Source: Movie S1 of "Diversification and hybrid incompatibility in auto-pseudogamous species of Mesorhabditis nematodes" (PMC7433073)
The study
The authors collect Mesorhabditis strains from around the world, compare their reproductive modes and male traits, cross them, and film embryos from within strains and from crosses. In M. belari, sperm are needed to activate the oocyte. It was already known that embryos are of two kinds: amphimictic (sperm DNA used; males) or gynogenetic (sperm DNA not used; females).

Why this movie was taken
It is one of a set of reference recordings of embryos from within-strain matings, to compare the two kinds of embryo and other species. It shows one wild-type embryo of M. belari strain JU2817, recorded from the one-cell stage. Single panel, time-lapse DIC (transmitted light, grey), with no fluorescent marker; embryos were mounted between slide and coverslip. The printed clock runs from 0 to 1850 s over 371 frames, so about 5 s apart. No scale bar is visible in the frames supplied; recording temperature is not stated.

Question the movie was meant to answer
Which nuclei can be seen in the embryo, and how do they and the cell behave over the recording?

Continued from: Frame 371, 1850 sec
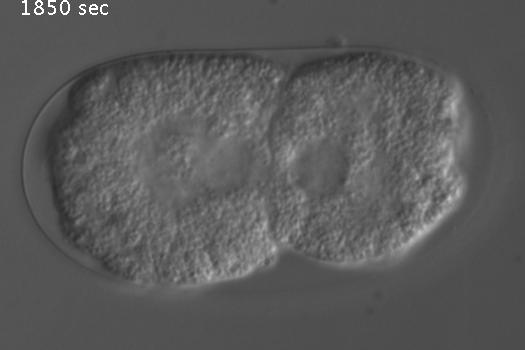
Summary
Sperm always activates the *M. belari* egg, which must then polarise and place a spindle whether or not sperm DNA is used. From 0 to 285 s, cortical contraction, probably actomyosin flow, drove a pseudocleavage furrow toward the presumptive anterior, squeezing off a small lobe whose neck stayed open. The single visible pronucleus moved posteriorly. The furrow held until about 465 s, then regressed by roughly 910–975 s as cytoplasm refilled the anterior. From about 380 s the pronucleus moved back toward the cell centre, slowly at first, probably pulled by microtubules; granule rows suggest asters on two opposite sides of it by 675 s. Its section shrank from about 750 s and it lost its outline at about 840–975 s, consistent with envelope breakdown, giving way to a bipolar spindle that rotated from about 30° off the long axis to nearly along it by 1095 s. The spindle kept a constant length until about 1255 s and then elongated, a cleavage furrow deepened from about 1390 s, and a boundary spanned the plane by 1505 s. Cytokinesis probably finished later. Nuclei began to take shape beside the boundary from about 1535 s, and by 1850 s AB and the slightly smaller P1 each had one round nucleus. Polarity and cell names are inferred from *C. elegans*.

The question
The movie answers this largely. One large pronucleus is visible (0, 285 s); it moves posteriorly, returns centrally, and becomes a hazy, two-pointed zone (910 s) that gives way to a spindle. No second pronucleus appears or joins it at any depth shown. The cell forms and loses a pseudocleavage furrow, then divides (1505 s), leaving one nucleus per daughter (1850 s). The lone pronucleus is the strong evidence for a gynogenetic, female embryo: in the amphimictic *M. belari* reference recording, a swollen paternal pronucleus lies near the posterior cortex before and during pseudocleavage and then meets the maternal one. A meeting before 0 s is therefore unlikely, because recording starts at an earlier stage than the one at which they meet there. Condensed sperm DNA, which gynogenetic embryos keep but do not use (PMC10456839), would be invisible in DIC. One nucleus per daughter is uninformative, since amphimictic embryos show it too. Chromosomes, and so what segregated, are not resolved, and DNA labelling would be needed for proof.

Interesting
1. The lone pronucleus reverses direction and centres without a visible partner, then apparently forms a bipolar spindle. Sperm-derived centrosomes may work even when sperm DNA is unused. The movement is certain, the mechanism a guess. Tubulin and centriole labelling, DNA staining and dynein depletion would test it.

2. The spindle zone turns steadily from about 30° off the long axis at 875 s to about 15° at 950–975 s and nearly 0° by 1095 s. A spindle built from one pronucleus is still aligned, perhaps by cortical pulling or cell shape. The rotation is seen over many consecutive frames, so confidence is good, though only in one plane. Three-dimensional imaging of labelled poles, with laser cutting of astral microtubules, would test its cause.

3. The lone pronucleus reaches about a fifth of the eggshell length across, against about a sixth for the maternal pronucleus in the amphimictic recording. An unreduced, diploid maternal genome could swell into a larger nucleus. With one embryo of each kind and varying focus this is only suggestive; nuclear volumes and DNA content in many embryos of both types would test it.

4. The anterior cortex keeps folding through mitosis, and P1's posterior blebs from about 1735 s, after pseudocleavage has ended. Contractility may be regulated locally, or compression by the mount may provoke it. The blebbing is clear, its cause unknown. Myosin imaging in compressed and uncompressed embryos of both types would separate these.

